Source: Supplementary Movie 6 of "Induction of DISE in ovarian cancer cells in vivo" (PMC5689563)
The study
The authors introduce shRNAs or siRNAs derived from the CD95 ligand (CD95L) gene into human ovarian cancer cells, in culture and in mouse xenografts, and test what they do to the cells.

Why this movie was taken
It is one of four matched movies combining two sensors with two siRNAs. HeyA8 ovarian cancer cells stably express the siL3WT sensor, the fluorophore Venus (green) linked to a short piece of CD95L containing the siL3 target site. Here they were transfected with siL3 (10 nM in the matching figure), which is fully complementary to that site. Green reports the sensor level. Single panel, phase contrast merged with green fluorescence, probably from an IncuCyte live-cell imager (10x objective). The printed clock runs from day 0 to day 6; frames are about 6 h apart if evenly spaced. Field 0.67 x 0.67 mm; scale bar 100 µm.

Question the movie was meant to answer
Over six days with this siRNA, how do the green sensor signal, the shape of the cells and the area they cover behave?

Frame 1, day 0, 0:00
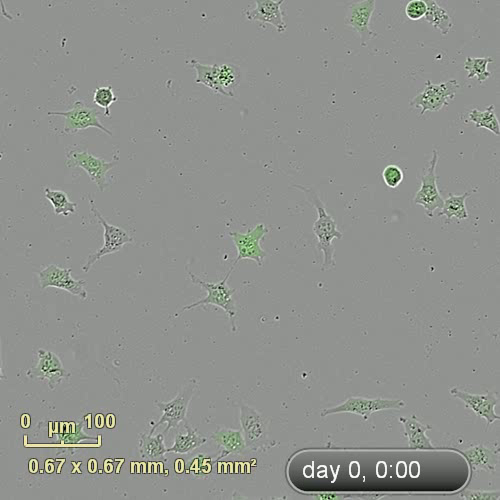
These are HeyA8 ovarian cancer cells, migratory, adherent and quick to divide, and each carries a built-in readout of RNA interference. They transcribe Venus linked to a piece of CD95L containing the siL3 site, so translation of that mRNA keeps them fluorescent. Once siL3 enters, its guide strand should load into Argonaute, and full complementarity should let Ago2 cut the sensor mRNA. Venus already made would then fade only through protein turnover and dilution at division, so the signal should lag behind silencing. The second question is cell fate: in other work, CD95L-derived siRNAs killed cancer cells, apparently by seed matches to survival-gene mRNAs (DISE, PMC5655136), an effect separate from cutting the sensor.

At the start the culture is sparse, roughly thirty-five mostly isolated cells with ample room to grow. Most are flattened and anchored, spindle-shaped or polygonal with fine protrusions, as healthy motile cells would be. A few are round and phase-bright, either in mitosis, poorly attached or dying; one frame cannot tell which. Their rounded thickness also concentrates the Venus signal. Venus is present but uneven, strong in one spread central cell and barely detectable in others, probably reflecting variable sensor expression, though silencing that began before the clock started cannot be excluded.

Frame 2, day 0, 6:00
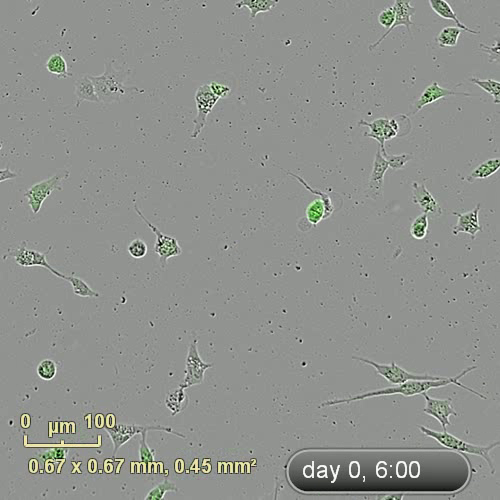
The cells are moving and reshaping within these first six hours, but the population shows neither clear growth nor clear silencing. I count about forty cells, only slightly more than at the start, rearranged enough that most cannot be matched one to one. Some have stretched into long spindles while others have pulled in and rounded, so adhesion and contractility are changing. A few joined pairs could be recent daughters, though no division was captured.

Venus persists, as expected if siL3 is only beginning to load into Argonaute and existing protein has yet to decay. It looks strongest in compact cells, where thickness concentrates the same protein, so this need not mean more expression.

A few cells now carry pale, thin-walled blisters, notably beside the compact bright cell near the centre, probably where membrane has detached from the actin cortex. That suggests local stress, perhaps from the transfection lipid; seed-driven DISE usually takes longer, so these blisters are not yet evidence for it.

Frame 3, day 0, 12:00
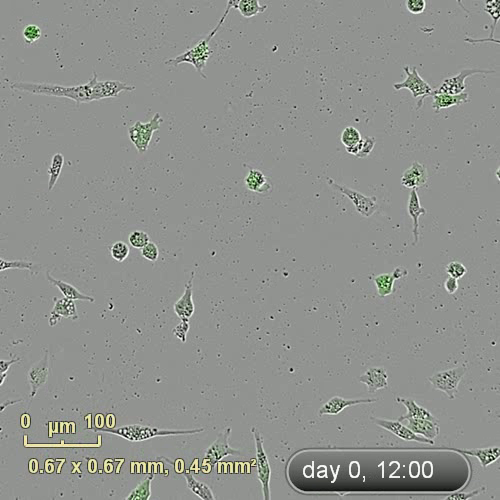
Silencing is probably starting to show: total Venus is nearly a third below its starting level, no cell is as bright as the central Venus-rich cell six hours ago, and many spread cells barely exceed background. Cutting the sensor mRNA would produce this slowly as existing Venus is degraded or diluted. In the matched culture given the mismatched siL3MUT, the same sensor has not fallen over these twelve hours, which favours silencing, although one field of moving cells keeps this tentative and several compact cells still hold clear Venus.

The cells remain motile, and many keep long spindles or anchored, polygonal bodies. I again count roughly forty, so net growth is small. Three round cells now sit together where one round cell and one spread neighbour sat before; the neighbour may have rounded and divided, or another cell migrated in.

The large, thin blisters are no longer evident, suggesting they resealed, burst or were shed. A crumpled body beside one round cell may be a dying cell, while vesicles filling a few spread cells could reflect lipid uptake or stress. Widespread death is not visible.

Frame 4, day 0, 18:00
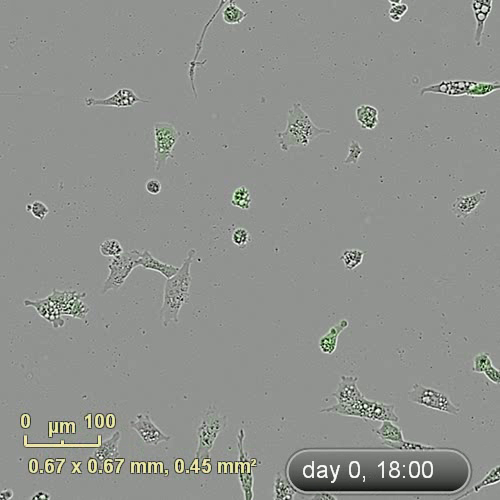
The cells are probably under transfection stress without yet dying in large numbers, because refractile vesicles now fill many of them. These could be endosomes or lysosomes loaded with lipid, or stress vacuoles; phase contrast cannot separate these. Cells given the mismatched siL3MUT fill with the same vesicles at this hour, so they are not specific to siL3 or DISE.

Silencing is now clearer, though incomplete: total Venus has fallen to about half its starting level, while the same sensor has risen by about a third under siL3MUT. Several broad cells barely exceed background, yet compact cells and some spread ones keep Venus. In the elongated pair, a Venus-positive cell lies against a nearly dark, vesicle-filled neighbour, so the difference is not just thickness; it may reflect variable expression or siRNA uptake.

The cells still move and adhere. The trio of round cells has dispersed, and spread cells now lie beside one round cell there, so some may have reattached after rounding, or others migrated in. I count about forty again, so net growth is slight. A lobed, fragmented-looking cell may be apoptotic, but death is not widespread.

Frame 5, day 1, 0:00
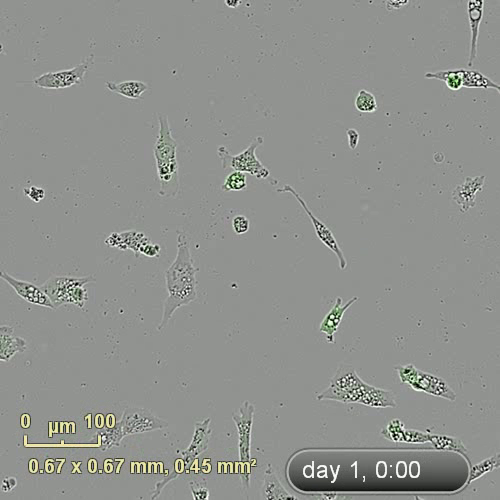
At one day the culture has stalled rather than collapsed: I again count about forty cells, although HeyA8 normally divide quickly. Balanced division and loss could give the same number, but I see no clear mitosis. Either siL3 or transfection stress could be slowing the cycle.

Adhesion is failing in some cells. Where a round cell sat against spread neighbours, there is now a contracted, granular clump, probably some of those same cells pulled in. A small cell at far left has become ragged, and another at upper right has shrunk; both may be dying. Other cells still crawl and stretch, including the Venus-positive cell at upper left, which has lengthened with large vacuoles crowded beside its nucleus.

Silencing remains partial. Venus fills that cell only faintly, partly because it has thinned, and one compact central cell looks dimmer. In the upper-right pair, however, the Venus-positive cell has rounded against its dark neighbour and stays bright, so it probably took up little siL3 or began with more protein.

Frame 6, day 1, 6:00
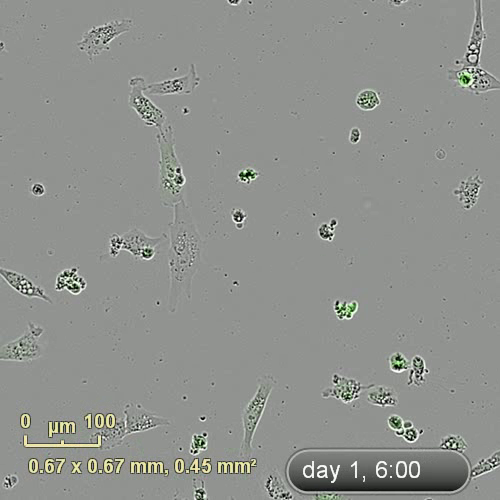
Cell death has now become widespread: what looked stalled at day 1 is tipping into loss. The long spindle cell near the centre is gone, with a shrunken, budding body near its former position. The vacuolated Venus-positive cell below it has broken into a cluster of blebs, and a spread cell at left has done the same. Such contraction and blebbing suggest apoptosis-like execution, with actomyosin squeezing detached cortex. Fragments that keep Venus probably still have largely sealed membranes, arguing against immediate lysis.

Venus-bright and Venus-poor cells both collapse, so visible sensor loss does not predict death. Condensation concentrates remaining Venus, so bright fragments do not rule out silencing. Cultures transfected with siL3MUT show only scattered deaths and keep spreading at this hour, even when siL3MUT silences its own matched sensor, so neither the transfection alone nor cutting the sensor readily explains the loss. Sequence-specific toxicity such as DISE is more likely, though the timing is early: with related shRNAs, gene silencing preceded death by more than two days (PMC5655136).

Survivors at upper left still crawl and now meet end to end, the large ones only faintly fluorescent. The contracted clump now includes a spread cell, so not all of it was dying, unless that cell migrated in.

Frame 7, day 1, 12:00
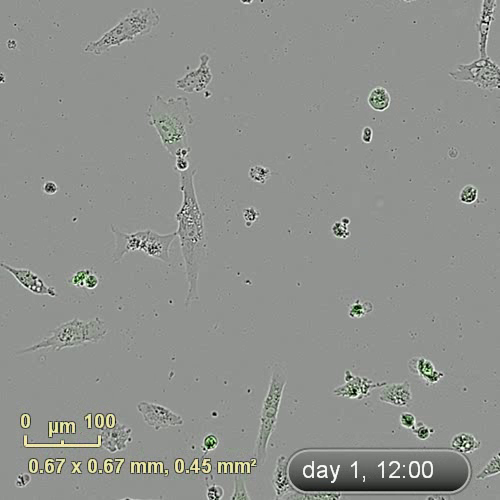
The first dying cells are now losing membrane integrity, the late stage of death that follows blebbing when no phagocyte clears the remains. Just above the centre, the lobed body that was Venus-bright six hours ago is a dark, granular remnant. Below it, another has a pale, thin-walled blister where a Venus-filled lobe sat. Silencing would probably not empty one lobe while its neighbour stayed bright, so leakage through ruptured membrane, as in secondary necrosis, is more likely. Falling Venus can therefore now mean death as well as RNA interference.

Death is not synchronous. The ragged cell at far right appears to have rounded up, while long-lived cells such as the Venus-positive spindle stay anchored. The large, faintly fluorescent cell at upper left has broadened, and the cell at far left has stretched.

In the upper-right pair, the bright Venus cell is no longer evident beside its dark partner, which has spread. It may have lysed, detached or moved past the edge of the field, so its loss cannot be counted as silencing.

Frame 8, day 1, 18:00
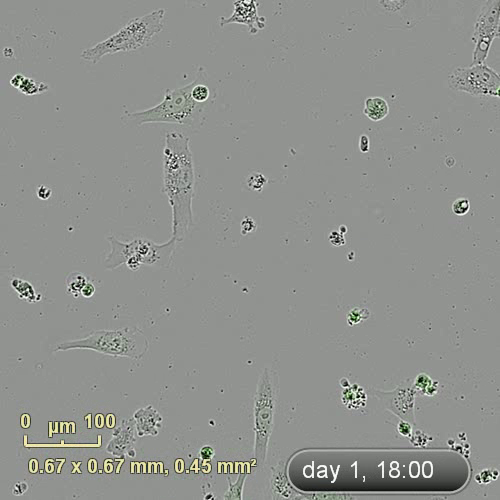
Death keeps spreading cell by cell, while the surviving cells still have a working cytoskeleton. The spindle at far left has lost its anchorage and contracted into a granular clump. The ragged cell at lower right has become a cluster of blebs, and two neighbours near the clock have broken into small bodies. Earlier victims are moving to the late stage: in the paired remnant at left, one lobe has lost most of its Venus inside a pale halo while its partner keeps some, again suggesting leakage rather than silencing.

The large cell above it has polarised, with a narrow tail and smooth, broad front, so its actin-driven protrusion persists. The faint Venus cell at upper left has also reshaped and now touches a round, granular body, probably its former neighbour.

Most spread survivors are Venus-poor, consistent with silencing, though thinness contributes. Several carry granular bodies, perhaps adhering debris or engulfed fragments; phase contrast cannot tell which.

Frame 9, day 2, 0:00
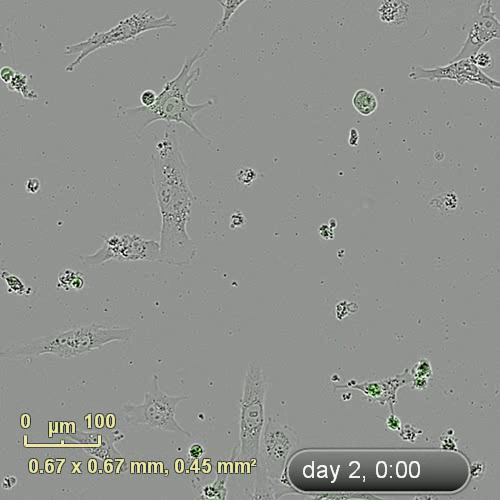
The survivors are now in contact with their dead neighbours and may be clearing them. At lower right, the thin, spread cell has reached into the place of the adjacent blebbed body, and a compact Venus-positive, granular body now lies within its outline, with small fragments left around its new arm. This non-professional phagocyte may have engulfed the body, or it may merely be stuck on top; phase contrast cannot tell. Either way, Venus within a survivor's outline can come from a corpse rather than its own sensor expression.

Remains left uncleared keep leaking: the lobed body above has lost its Venus but kept its shape, and the round Venus-positive cell at far right has collapsed into a dark, granular ghost.

Contraction is not always terminal. The ragged cell near the scale bar appears to have respread into a star shape, and the faint Venus cell at upper left has grown several long protrusions. Anchored cells remain mostly Venus-poor, consistent with sustained silencing, and I see no clear mitosis, so loss is not being replaced.

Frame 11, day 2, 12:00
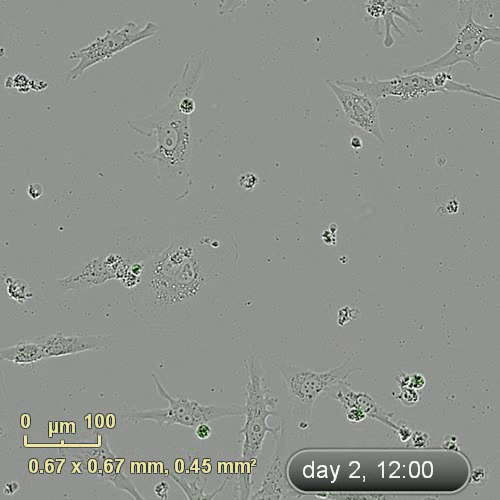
The die-off has paused, and the remaining cells are spreading and crawling: I see no clear new collapse in these twelve hours and no mitosis. The round Venus-bearing cell at upper right had stayed round, about 32 µm across, in nearly the same place for some 36 hours, from day 0, 18:00 to day 2, 6:00; it has now apparently been replaced by one anchored, vesicle-filled spindle. Reattachment is likely, so rounding there was not death. Rounding that long could be a stalled mitosis ending without division, or simply lost adhesion. The spindle's fainter Venus may mostly reflect thinning.

The large polarised cell has become a flat disc roughly 140 µm wide with a broad lamella. Growth arrest or failed division could produce this, but I cannot confirm either.

Survivors still handle corpses. The cell beside that disc has picked up the Venus-containing remnant to its left and now carries it on the opposite edge. At lower right, the Venus body now bulges from its host's margin as a refractile sphere, which favours surface attachment over engulfment. Several uncleared remains have lost Venus, consistent with leakage, while spread cells stay Venus-poor, as sustained silencing predicts.

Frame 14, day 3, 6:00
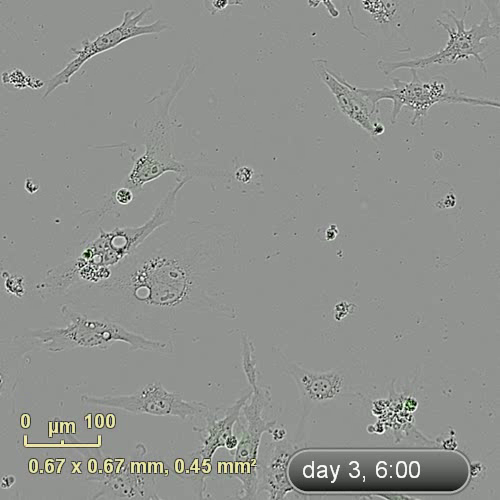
The survivors stay motile but do not repopulate the dish. I see no mitosis, only about fifteen to twenty spread cells, and they are moving the dead around. The lower-right cell has contracted beneath a growing pile of corpses and joined the lobed Venus-positive remains beside it. Fine processes still radiate from the clump, so it may be gathering debris, but it could equally be dying itself.

At upper left, a Venus-positive body passed over its host and now sits at the opposite edge as a refractile sphere, which favours surface transport. Corpses beyond reach barely move.

Two survivors have developed large, clear vacuoles: the disc-shaped cell and its neighbour, which has collected more remains. The disc cell's vacuole swelled within about six hours to roughly 20 µm. Swollen macropinosomes, phagosomes or lysosomes are plausible, making digestion or endolysosomal stress possible. Spread cells remain mostly Venus-poor, consistent with continued silencing, though thinness still contributes.

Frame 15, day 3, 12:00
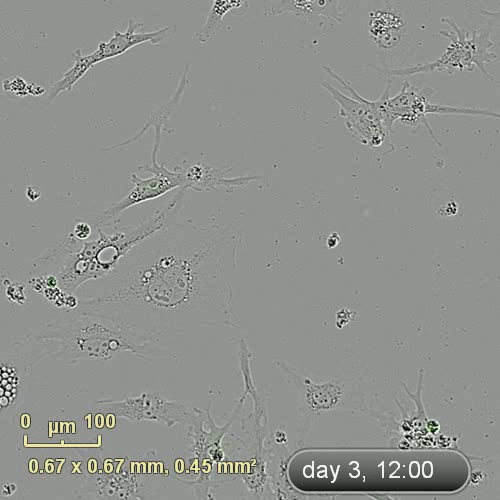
The survivors' large vacuoles are actively turning over. Within six hours the disc-shaped cell has lost its roughly 20 µm vacuole, keeping only small ones, while its neighbour's has enlarged to about 30 µm. Both cells stay anchored, so this swelling is not immediately lethal; endolysosomal fusion and emptying probably drive it. A cell partly in view at the left margin is packed with refractile spheres, either swollen vacuoles or lipid droplets. The disc cell's nuclear region is enormous, about 55 µm across, yet faint lines cross it and nucleoli sit at its opposite ends. Twelve to eighteen hours ago it showed two separate outlines, each with its own nucleolus, so it may hold two or more nuclei pressed together; failed division is then at least as likely as DNA replication without division.

The neighbour has moved its Venus-containing corpse cluster about 55 µm to its outer edge, which favours surface attachment over digestion. The refractile sphere has passed from the upper Venus cell to this cell's margin, and a stationary remnant has been pulled back onto a spread process.

The lower-right clump has sent out long new arms, so it was not simply dying. I see no mitosis; spread cells remain Venus-poor.

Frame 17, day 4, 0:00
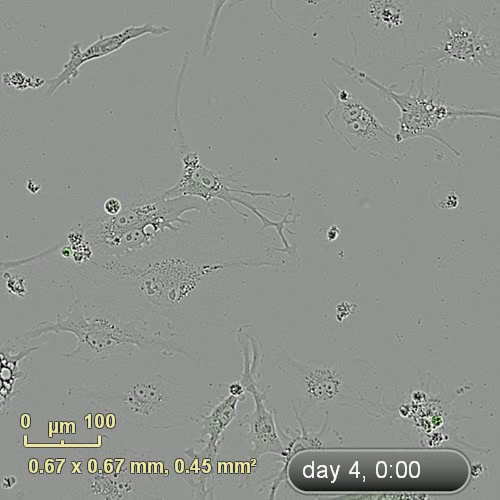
The surviving cells are coping with their vacuoles while remaining stalled. The neighbour's roughly 30 µm vacuole flattened, then shrank to under half that width, and the disc-shaped cell has traded its larger vacuoles for fine granules. Membrane recycling, with water and solute export, could drive this. The sphere-packed cell at the left margin now extends spiky processes, so it is alive and attached.

The neighbour and the paler cell of the upper-right pair each appear to contain two nuclei. The paler cell is apparently the one that stayed round through most of days 1 and 2, so a long, failed mitosis could explain its state, though overlapping cells could mimic it. Failed cytokinesis could also underlie the disc cell's enlarged nuclear region. I see no mitosis or new death.

The Venus-positive cell stretched out, then crawled away and sent out branched arms. The refractile sphere dimmed within six hours but kept a sharp, bright outline; with so thick a body a change of height could do this, so leakage is not shown. Most spread cells remain Venus-poor, but a cell at the lower edge keeps some, so silencing may be uneven or waning.

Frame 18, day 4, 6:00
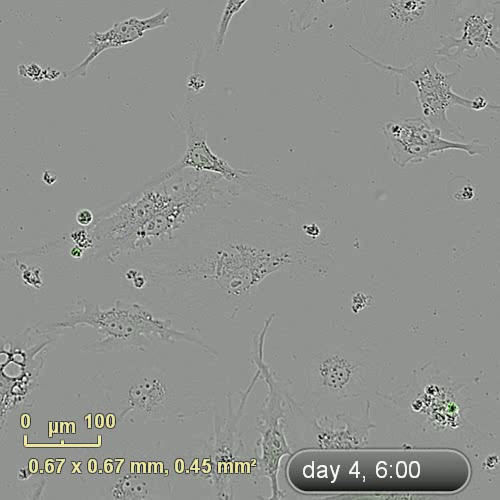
The arrested survivors remain strongly migratory, and their crawling keeps redistributing the dead. Judged against corpses that kept their relative positions, the disc-shaped cell moved about 70 µm, so its great size and flatness have not disabled its motility. Its advancing margin has pulled a corpse some 50 µm toward the cell body, probably by coupling it to rearward actin flow. Other remains travel outward: one now sits far along the Venus-positive cell's tail, and the refractile sphere, again clearly Venus-positive, has reached the neighbour's outer edge. Attachment to the surface explains this better than digestion.

The neighbour's large vacuole has shrunk to small remnants. The left-margin cell now shows one of roughly 25 µm, but that part of the cell was out of view six hours ago, so growth or fusion there cannot be judged. Additional nucleoli visible at the neighbour's far end make overlapping cells as likely as failed cytokinesis.

The Venus-positive cell withdrew its branched arms. Most spread cells stay Venus-poor, though faint Venus persists near the lower edge. I see no mitosis or clear new death.

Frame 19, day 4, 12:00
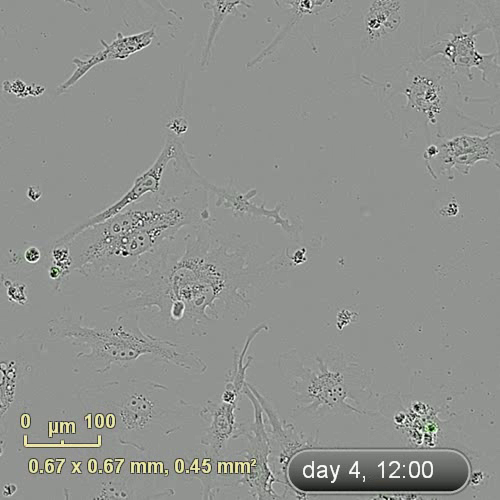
The arrested cells keep changing shape and position without dividing. Judged against stationary corpses, the paler upper-right cell crawled roughly 70 to 85 µm with its granular body in tow, while its partner withdrew its long arms and flattened.

The spindle now lying along the vacuolated neighbour's upper edge is most likely the Venus-positive cell itself: its arms still meet at the same three-way junction, but the nucleus has left that junction and slid into the lower arm, while the other arms stay anchored. The two nuclei still side by side in the neighbour, with no third now evident, make failed cytokinesis somewhat more likely.

The disc-shaped cell has moved over the place of the two-lobed corpse, which is no longer there. A smooth refractile body, about 26 µm long, now sits at that cell's edge; it could be the reworked corpse or a new vacuole. The refractile sphere moved some 55 µm beyond any clear cell margin, so a process too thin to see may be carrying it.

Venus remains clearest in corpses, and I see no mitosis or clear new death.

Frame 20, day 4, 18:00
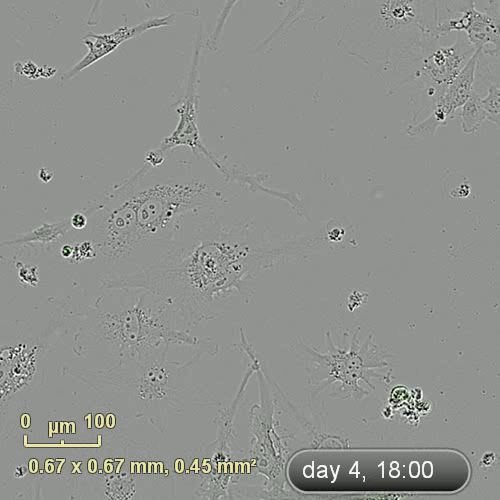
The arrested cells remain mechanically active, and the two-nucleus state of the vacuolated neighbour is now clearer. Its two large nuclei, each with prominent nucleoli, lie side by side with no visible border separating their cytoplasm, making failed cytokinesis the likeliest explanation. Its bright vacuoles have given way to finer granules, probably through continued membrane turnover.

The three-armed, faintly Venus-positive cell has brought its nucleus about 60 µm back to the junction of its arms, judged against stationary corpses, so its body shuttles along anchored processes. The corpse at its front has moved roughly 80 µm the opposite way, onto a trailing process, as coupling to rearward cortical actin flow would predict. The refractile sphere came back about 50 µm beside a newly visible thin extension, which probably carried it.

The disc-shaped cell has lost its smooth refractile body, and the star-shaped cell has withdrawn its broad margin into radiating spikes. In the lower-right corpse pile a round, Venus-filled body about 25 µm across has appeared; it could be a living cell rounded up among the remains as well as a corpse. Spread cells stay Venus-poor, with no clear mitosis or new death.

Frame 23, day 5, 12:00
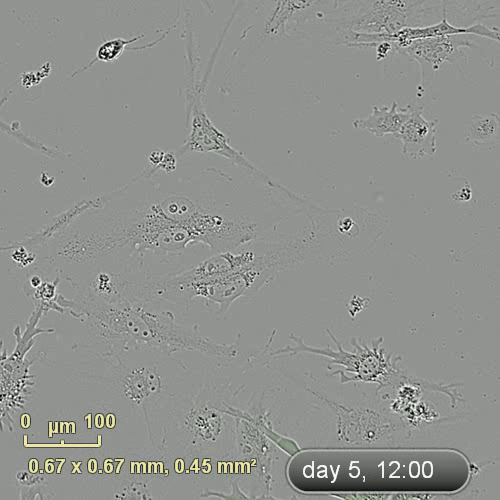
The most informative change is that Venus leaves the lower-right corpse pile as a living Venus-positive cell appears. The pile's rounded, Venus-bright body held for at least six hours; a Venus-filled cell then spread beneath the debris, and six hours later the pile was dark and a smooth Venus-positive spindle lay about 170 µm away. These are probably one cell, although the spindle could have crawled in from the lower edge. This survivor may have escaped silencing or be recovering sensor expression.

Real remains behave differently: at left, a Venus-bright lobe ballooned and went dark, consistent with membrane rupture.

A new cell may have arisen at upper right: six hours ago the paler, apparently binucleate cell was a single body, and in its place two granular cell bodies now lie joined side by side. A two-nucleus cell pulling apart, or a division between frames, would explain this, though a hidden overlapping cell cannot be excluded.

The upper-left spindle has collapsed into a compact refractile body on thin retraction fibres, suggesting detachment or late death, though mitotic rounding is possible. The disc cell's giant nuclear region now separates into two large nuclei or lobes, and its neighbour keeps two, consistent with failed division. Other survivors still send out arms.

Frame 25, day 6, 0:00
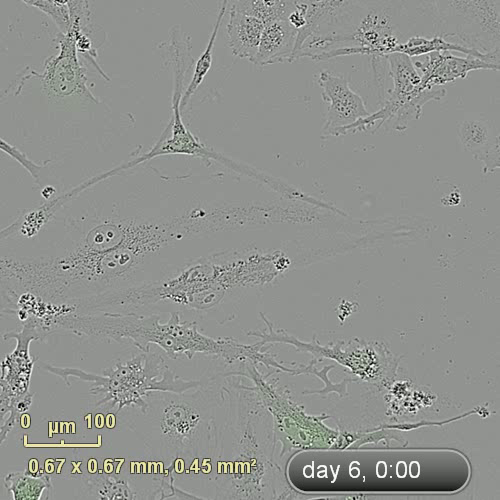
The sensor is probably escaping silencing in some survivors, perhaps as siL3 decays or leaves Argonaute. Total Venus has climbed from a few per cent of its starting level to about a quarter within twelve hours. The lower Venus-positive spindle first contracted, then, if it is the same cell, spread about fourfold into a broad cell with an intact nucleus and became no dimmer; spreading alone should have dimmed it. Venus also shows faintly in the star-shaped cell as its margin broadens, while in the three-armed cell thickening may explain the rise. Two further Venus-positive cells lie at upper left and at the lower-left edge and could be migrants. Large binucleate cells stay dark, so recovery is uneven.

At upper left, the refractile body became a granular remnant as a Venus-positive cell came in from the upper edge, making mitotic rounding unlikely, though the body may itself have respread.

The disc cell's two nuclei shifted together about 55 µm and then part of the way back, supporting one shared cytoplasm, and a corpse was drawn nearly 90 µm to this cell's margin as its long leading process withdrew. At upper right, the two joined bodies separated into two cells, one still carrying the corpse. I saw no rounded mitosis, so at day 6 the survivors are sparse, enlarged and motile, with at most rare division.

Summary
HeyA8 cells make Venus from an mRNA carrying the siL3 site. Ago2 loaded with siL3 should cut that mRNA, so Venus fades as existing protein is degraded or diluted. Roughly thirty-five to forty small, motile cells began with uneven Venus. Total Venus fell by nearly a third by 12 h and by half by 18 h, vesicles accumulated, and numbers stalled by day 1. Between about day 1, 6:00 and day 2, 0:00, many cells contracted, blebbed and broke up in an apoptosis-like way, and some corpses then lost Venus, probably by leakage. By day 3 about fifteen to twenty spread cells remained. Survivors crawled, cycled large vacuoles and dragged corpses while flattening enormously; some came to hold two nuclei, probably through failed division. I saw no clear rounded mitosis, though one upper-right survivor may have split in two on day 5. Venus stayed low in most spread survivors, but was clear in some by days 5 to 6.

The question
Venus falls to about half by 18 h, a quarter by day 2 and a tenth or less from day 2, 12:00 to day 5, 18:00, then returns to about a quarter at day 6 in a few living cells. Small spindles and polygons give way to blebbing fragments, then to huge, flat or long-armed survivors. Covered area, corpses included, stays near 15% of the field through day 1, then roughly triples to about 40% by day 6. Since few cells survive, that rise reflects enlargement, with any migration, and confluence would overstate survival.

The matched movies separate the causes. With mismatched siL3MUT the same sensor brightens more than tenfold and the cells fill the field by about day 4, so the fall here needs siL3. When siL3MUT silences its own matched sensor, cells also fill the field, so cutting the sensor is not what kills. When siL3 meets a mutated site, Venus rises, yet there too some cells die and the survivors enlarge. Silencing therefore depends on the target site, whereas the harm follows siL3 without it, as DISE predicts. The early vesicles occur with both siRNAs. Thinning, death and leakage also lower Venus here.

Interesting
1. Survivors become giant, and at least one appears binucleate while still migrating. Cytokinesis failure, a stalled mitosis or endoreplication with a senescence-like arrest could cause this; one cell stayed round for about 36 h before respreading and later showing two apparent nuclei. I am confident of the enlargement, moderately of two nuclei, and unsure of mechanism. Track H2B-labelled nuclei and membranes, measure DNA content and EdU, and stain for senescence markers.

2. Survivors carry corpses tens of micrometres across or along themselves. Coupling to actin flow probably moves them; transport is clear, but surface attachment versus engulfment is not. Confocal stacks with pH-sensitive corpse dye would separate these, and inhibiting actin or myosin would test the motor.

3. Venus returns or persists in a few late survivors while the giant cells stay dark. Loss of active siL3 or poor initial uptake are both possible; confidence is moderate because identities were lost between frames. Flat giant cells stay bright when siL3 cannot cut the sensor, so thinness alone does not explain the dark ones. Track single cells with labelled siL3 and re-transfect at day 5.

